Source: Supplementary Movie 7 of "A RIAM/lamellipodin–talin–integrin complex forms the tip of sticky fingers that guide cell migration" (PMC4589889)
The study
The authors use indirect bimolecular fluorescence complementation (BiFC) in living cells to image a complex of an MRL adaptor protein (RIAM or lamellipodin), talin and integrin, and ask where it is found and what it does at the cell edge.

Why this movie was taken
It compares the BiFC signal with vinculin, a protein of mature focal adhesions. U2-OS cells express VN-RIAM and integrin αIIb-VCβ3, each carrying part of the fluorescent protein Venus; fluorescence (green) appears when the two parts come together. They also express mCherry-vinculin (red). Cells were plated on fibrinogen for 2 h and filmed live by TIRFM, which shows mainly what lies close to the coverslip. Left: merged overview, with a tilted box around one protrusion. Right: the boxed area enlarged and turned upright, as vinculin alone (grey), BiFC alone (grey) and colour overlay. 12 frames, no printed clock; the methods give 5 s intervals for such imaging, but the caption does not state the interval. Scale bar 5 µm (overview).

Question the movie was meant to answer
How are the BiFC signal and vinculin distributed relative to each other in the cell and in a protrusion over time?

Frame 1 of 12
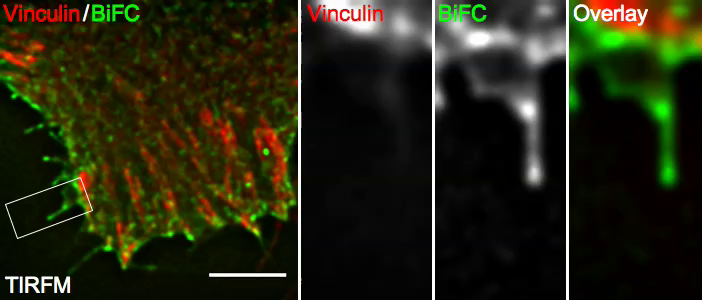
This U2-OS cell, spread on fibrinogen, carries integrin αIIbβ3, whose affinity for ligand rises when talin binds the β3 tail; it probably grips through this integrin, perhaps with its own integrins helping. From other work, RIAM, an MRL adaptor that binds Rap1 and the membrane, brings talin to integrin; it also binds Ena/VASP proteins, which promote actin filament elongation. Because talin bridges RIAM and the integrin, the two Venus halves come together indirectly, so BiFC marks where this complex is or has been carried, not whether the integrin holds ligand: in a companion movie, αIIbβ3 that cannot bind ligand still gives BiFC in filopodia. Joined Venus is essentially irreversible (PMC6597557), so loss of signal at a site need not mean natural disassembly. Vinculin reports reinforced adhesions: in vitro, actomyosin force frees talin from RIAM and exposes its vinculin sites (PMC7305319). The movie tests whether the complex sits in those adhesions or ahead of them.

After about 2 h of spreading, the two populations are already largely separate. Vinculin fills elongated plaques behind the edge, probably at the ends of stress fibres, while BiFC lines the cell margin and thin, filopodium-like protrusions, with weaker puncta under the cell body. The boxed protrusion carries BiFC along its shaft, concentrated at its tip and near its base, where a faint web of membrane joins it. Vinculin is strong in the cell behind but barely detectable in the shaft, so this finger holds integrin complexes without an obvious mature adhesion. Whether it is extending or retracting cannot yet be told.

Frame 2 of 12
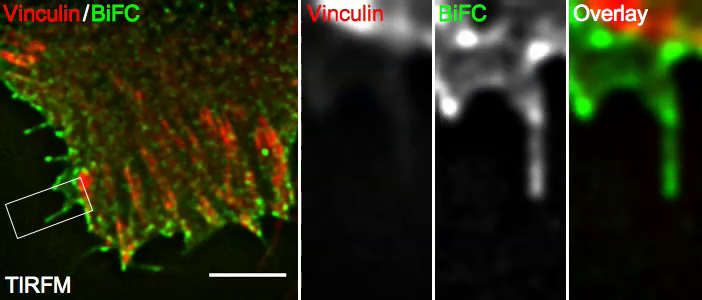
The boxed finger appears to lengthen slightly, by roughly 0.2 µm, while the membrane beside it spreads. BiFC reaches a little farther out, but the compact tip spot has become a more even streak along the distal shaft, and the spot at the neck has dimmed without clearly moving. Complexes probably redistribute as actin polymerises at the tip, although bending toward or away from the coverslip could also change their TIRF brightness.

The larger change is at the base. The web now bridges the finger and a neighbouring protrusion with a smooth concave margin, closing the notch between them, and the neighbour's tip has become strongly BiFC-positive. A small lamellipodium is probably filling in between the two protrusions, its arc shaped by membrane tension.

Vinculin shows only a faint, diffuse haze in this new web and forms no plaque there, while the large adhesions behind barely change. The complex therefore occupies newly advanced membrane without detectable vinculin reinforcement.

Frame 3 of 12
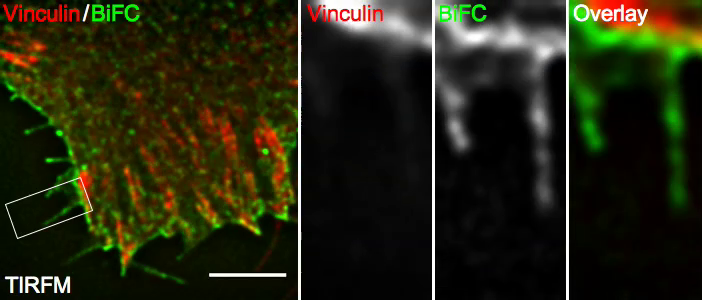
Actin-driven extension now appears concentrated in the fingers, while the web between them has stalled. The boxed finger gains another 0.2 µm or so, and its neighbour pushes a new thin tip about 0.5–0.6 µm beyond its former blunt end; other filopodia around the cell also reach farther. These gains fit filament elongation at the tips, although some shafts may simply have settled into the TIRF field.

BiFC becomes beaded and less tip-weighted: the neighbour's intense tip spot gives way to a dimmer bead near its old position plus a distal streak, while a shaft bead in the boxed finger stays almost fixed as the tip advances. Some complexes may therefore be held by fibrinogen-bound integrin.

The web's margin does not advance and its BiFC dims, so my earlier idea of a lamellipodium filling the notch is weakened. BiFC instead forms a band along the cell body's edge, just ahead of vinculin, which still forms no plaque in either finger.

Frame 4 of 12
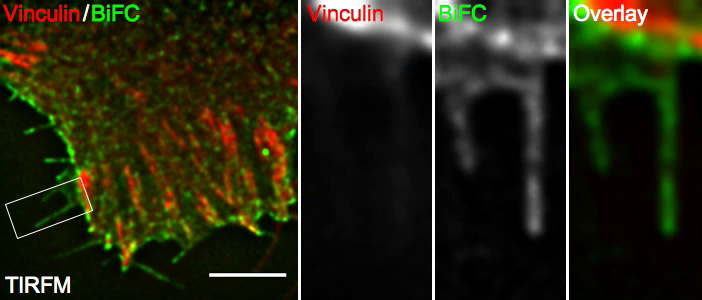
The boxed finger now extends faster, its tip advancing about 0.45 µm compared with roughly 0.2 µm in each earlier interval; its neighbour gains about 0.3 µm while leaning slightly toward it. If frames are 5 s apart, the boxed tip moves at about 5.5 µm/min, or 90 nm/s. That is ordinary filopodial growth: myosin-X-tipped filopodia of U2-OS cells elongate at a median of 110–160 nm/s (PMC11527427). The Ena/VASP that RIAM can bind may help it.

BiFC keeps pace with the boxed tip, and the distal shaft is now its brightest stretch, so the earlier loss of tip weighting was transient. The fixed shaft bead has faded into a more even line, which weakens my idea of lasting anchorage by fibrinogen-bound integrin.

BiFC now outlines the web as a thin arc joining both fingers, although its margin has hardly moved. Complexes probably gather at this membrane edge, or the edge has settled closer to the coverslip. The band along the cell body breaks into spots, while vinculin stays in its plaques behind and builds none in the lengthening fingers.

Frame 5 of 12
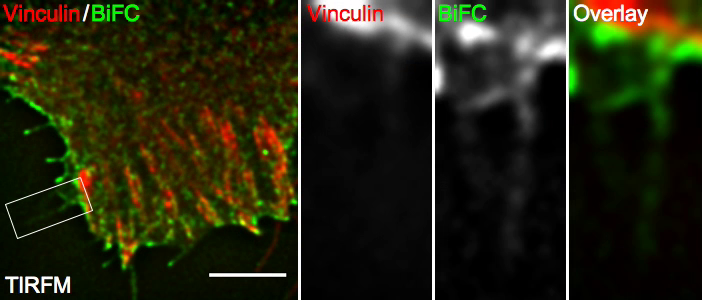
The boxed finger has probably lost its close hold on the fibrinogen and lifted partly out of the TIRF field. Its BiFC drops to a faint, blurred line along nearly the whole shaft, which has swung about 0.3 µm toward its neighbour, itself almost invisible now. Since joined Venus does not readily separate, lifting or redistribution explains this better than the complex coming apart. The faint tip lies at or slightly beyond its last position, so the finger has not clearly retracted. Its sideways swing further weakens the idea of firm anchorage along the shaft.

The web has resumed advancing, by roughly 0.3 µm, its BiFC-lined margin now slanting between the fingers, so my lamellipodium idea regains support. BiFC also condenses into intense patches along the cell body's edge, where complexes may be clustering on close-contact membrane.

Other filopodia fade, shorten or appear in this one step, through lifting and swinging or because the interval is longer than 5 s. Not all are so mobile: one about 2 µm long, farther along the margin, has kept its BiFC-bright tip in place since the first frame and is probably anchored there. Vinculin plaques largely persist behind, with only haze reaching the web.

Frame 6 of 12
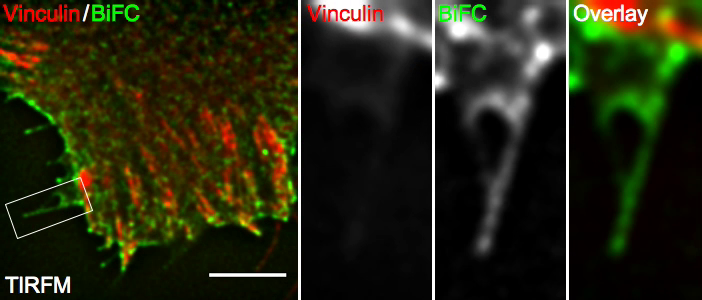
The boxed finger has probably settled back against the fibrinogen after swinging sideways: BiFC returns along its whole shaft at once, sharp and continuous to a small tip spot. This supports lifting rather than loss of the complex in the previous frame. Its tip has moved about 0.5 µm toward the neighbour but hardly farther from the cell, so this is mostly pivoting about the base rather than growth.

The neighbour now appears as a faint strand running from the web into the boxed shaft, enclosing a small gap. The two fingers are probably converging and may be zipping together, although they could simply overlap. BiFC lines the web's margin again, now a deep concave arc slung between the fingers, as expected of membrane under tension, with little net advance. The edge patch beside the finger's root has condensed into a compact spot.

Vinculin faintly traces the web and shaft without forming a plaque, suggesting a diffuse pool or slight channel bleed-through rather than a reinforced adhesion.

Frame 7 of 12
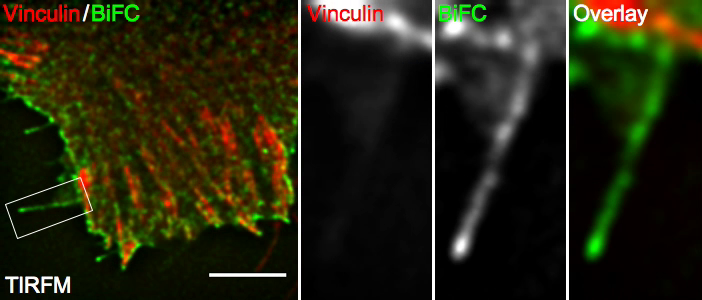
The boxed finger has probably fused or zipped with its neighbour, and membrane now fills the gap they enclosed. The neighbour's strand is no longer distinct, and a dim BiFC sheet tapers along one side of a single straight shaft, replacing the deep concave arc. This favours convergence over simple overlap, although the neighbour could have lifted or retracted. The web has resumed filling in, so the stalled, tension-held margin was only transient.

The finger pivots another 0.4 µm or so in the same direction, with almost no outward growth. Yet BiFC becomes strongest at its tip and beaded along the shaft, while the compact spot at the root dims. Complexes have probably concentrated at the tip without extension, or the tip presses closer to the fibrinogen; tip enrichment therefore need not track elongation.

Vinculin spreads as a faint haze through the new web but leaves only a trace just behind the BiFC-rich tip, far weaker relative to BiFC than in the web. This argues against bleed-through as its main source.

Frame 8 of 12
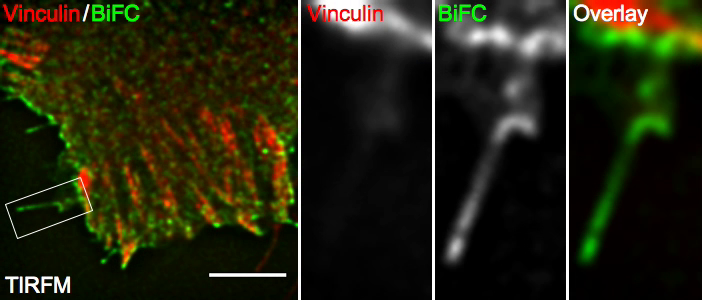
The root of the boxed finger has reorganised while its outer half holds steady. The straight proximal shaft is gone, replaced by a dim veil of membrane with one BiFC bead. The veil ends about 1.3 µm from the cell body in a bright BiFC hook that joins the distal shaft and reaches roughly 0.5 µm beyond the shaft's former line, away from the old neighbour. Most likely a small lamellipodium has advanced along that side, with complexes lining its front. Alternatively, the proximal shaft has buckled under cortical pulling or compression, leaving the hook as its bent remnant.

The tip moves only about 0.1 µm, and its BiFC peak dims by at least a quarter yet remains the brightest point of the distal shaft, so part of the enrichment persists while growth is nearly stalled. The older web toward the neighbour dims and shows gaps, so the filling I described last time was not sustained, or it has lifted.

Vinculin haze gathers slightly behind the hook but forms no plaque, consistent with BiFC marking the front edge without mature adhesion.

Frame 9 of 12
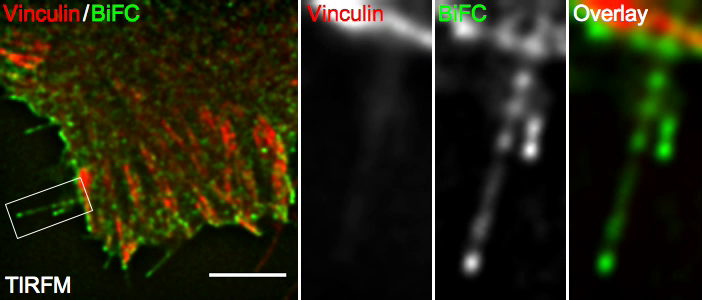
The hook has resolved into two structures: the boxed finger regains a straight shaft back to the cell body, marked by three BiFC beads, and a separate short finger now stands beside it where the hook's outer end was. The short finger's BiFC-bright tip lies about 0.3 µm farther out than that end. A filopodium has probably grown from the advanced margin, with complexes gathering at its tip. Buckling alone, my alternative last time, would not readily leave a second finger.

The boxed tip gains roughly 0.2 µm and swings about 0.3 µm back, away from the old neighbour. BiFC condenses into a compact tip spot while the middle of the shaft dims, so complexes have shifted tipward or the shaft has lifted.

A filopodium reaching some 3 µm beyond the cell's lower margin also brightens. A faint line already lay along its track in the preceding frames, after a shorter BiFC-bright finger there had dimmed, so most of it has probably settled back into the TIRF field rather than grown in one step.

Vinculin faintly follows the boxed shaft but forms no spot at either BiFC-rich tip.

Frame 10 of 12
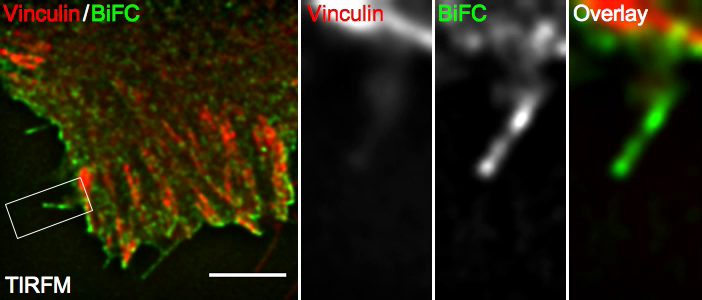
The boxed finger has abruptly lost its long outer reach. One BiFC-rich shaft now stands where two fingers were, and its tip lies about 1.8 µm closer to the cell than the former long tip, beyond which no BiFC remains. Retraction, with complexes swept inward along the shortening shaft, would fit its bright inner bead. At 5 s per frame, however, this means roughly 20 µm/min, or 350 nm/s: three times the median for myosin-X-tipped U2-OS filopodia, though such fingers can also collapse in sudden snaps (PMC11527427). The long finger may instead have detached and lifted out of the TIRF field, leaving the short finger to swing and lengthen in its place, with its tip shifted by about 0.8 µm. The frames cannot decide between these, or rule out merging of the two fingers.

The complex therefore did not hold the outer shaft against the fibrinogen. Vinculin gathers as haze at the base and follows the surviving shaft to a very faint tip spot. This is too weak to call an adhesion, while the plaques behind persist.

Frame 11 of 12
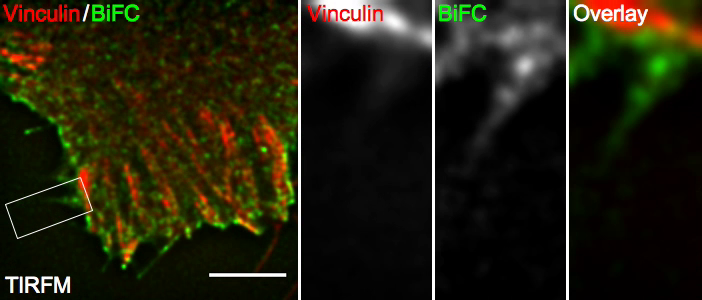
The surviving finger has probably tilted away from the fibrinogen, starting at its tip. BiFC now fades progressively along the shaft, and the tip spot is gone. The dim end is still traceable to within about 0.4 µm of its last position, so full retraction is unlikely, although the true tip can no longer be located. The visible shaft also lies roughly 0.4 µm to one side, consistent with pivoting or with a different finger coming into view.

BiFC has shifted toward the root. The intense shaft bead is replaced by two weaker ones, the brighter close to the cell body, within a cone of membrane that now broadens the base. Complexes may have moved inward with actin flow, but a bead travelling 0.5–0.9 µm in one step cannot be distinguished from new clustering as membrane settles there.

Vinculin loses its faint tip spot together with BiFC brightness, as lifting or partial retraction would produce, which argues against a nascent adhesion at that tip. Its haze persists only in the cone at the root. The mature plaques behind persist.

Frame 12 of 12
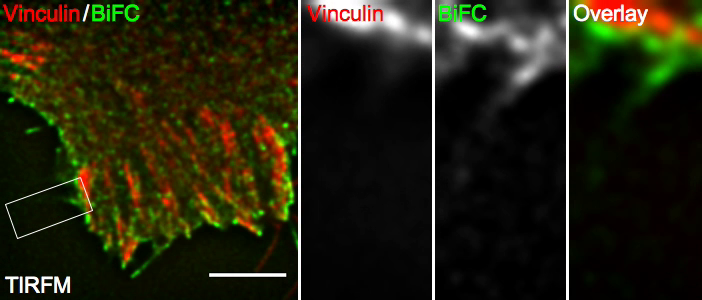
The finger's close contact with the fibrinogen keeps shrinking toward its root. The continuous BiFC shaft now fades about 0.7 µm nearer the cell, yet a very faint spot remains near its former end. If that spot belongs to the finger, the outer shaft has lifted out of the TIRF field; otherwise it has partly retracted.

The cone of membrane at the base has thinned, reopening a dark notch beside the root, so that broadening was transient. The two shaft beads give way to one elongated BiFC streak, perhaps through merging, while complexes brighten along the cell body's edge as a nearly continuous, patchy band. Inward movement of membrane and complexes would explain this, as would closer contact there.

Vinculin leaves only haze at the root, with its plaques persisting behind; one peripheral group has slid inward by about 0.3 µm over the whole film, probably under stress-fibre pull. Through all 12 frames, the boxed fingers grow, swing and disappear without building a vinculin plaque. Not every finger is so loose: the 2 µm filopodium farther along the margin has kept its BiFC tip within about 0.2 µm throughout, probably anchored, also without a plaque. The complex is thus found at the edge, ahead of mature adhesions, in both mobile and stationary fingers. This movie shows that separation, not whether the complex drives protrusion.

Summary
In this U2-OS cell, the RIAM–talin–integrin complex reported by BiFC lines the edge and filopodium-like fingers. Vinculin marks reinforced adhesions behind, probably at stress-fibre ends. Times assume 5 s per frame, which is unconfirmed, though the boxed finger's early growth (about 0.28 µm per frame) matches a finger in a companion movie stated to be filmed at 5 s (about 0.3 µm per frame).

From frame 1 to 4 (0–15 s), the boxed finger lengthens by about 0.85 µm, consistent with actin polymerisation at its tip, and carries BiFC to its end. In frame 5 (20 s) BiFC dims along nearly the whole shaft, then returns in frame 6, probably because the finger lifts and resettles. By frame 7 (30 s) the finger has pivoted toward its neighbour and may have fused with it, while the web between them fills in transiently. A second short finger stands beside it in frame 9 (40 s). From frame 10 to 12 (45–55 s) the long reach is lost and BiFC fades toward the root, through retraction, lifting or both. Elsewhere, one filopodium about 2 µm long keeps its BiFC tip in place throughout. The vinculin plaques largely persist; one peripheral group slides inward by about 0.3 µm.

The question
The movie answers this clearly for distribution. BiFC concentrates along the cell margin and in protrusions, whereas vinculin fills elongated plaques behind; all frames show this. Within the boxed protrusion, BiFC occupies shaft and tip (frames 1, 4, 7 and 9), while vinculin is at most a faint haze with very faint distal patches (frames 6, 7 and 10), less than a tenth of plaque brightness, and never forms a plaque. The separation is incomplete: BiFC puncta lie under the cell body, BiFC is not depleted over the plaques, and the signals overlap in places near the edge, notably along the lower margin. Force-driven exchange of RIAM for vinculin on talin, shown in vitro (PMC7305319), could produce this order, but the movie does not test it. Over time, the answer is partial, because lifting mimics loss in TIRF and joined Venus does not report natural disassembly. This is one cell, and it does not show function.

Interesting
1. The boxed finger swings sideways by over 1 µm between frames 4 and 7 while rich in BiFC, yet another BiFC-tipped filopodium holds its tip within about 0.2 µm for the whole film. BiFC therefore does not by itself tell a loose finger from a held one. The study's companion movie agrees: αIIbβ3 unable to bind ligand still gives BiFC in filopodia. The motion is clear, the interpretation moderately sure. Imaging BiFC with a ligand-bound integrin antibody, traction sensors or interference reflection would test it.

2. BiFC tip enrichment does not track elongation: the tip is brightest in frame 7, after almost no outward growth, yet streak-like during the fastest extension in frame 4. Complexes may accumulate when growth stalls, or the tip may press closer to the coverslip. I am unsure. Faster imaging with a membrane reference and an actin marker would separate these.

3. BiFC beads appear along the shaft, as in frame 9, and rearrange between frames. They could be clusters carried by actin flow or motors such as myosin X, or merely points of close contact. This is speculative. Subsecond tracking with a membrane reference, plus actin or myosin X perturbation, would test it.

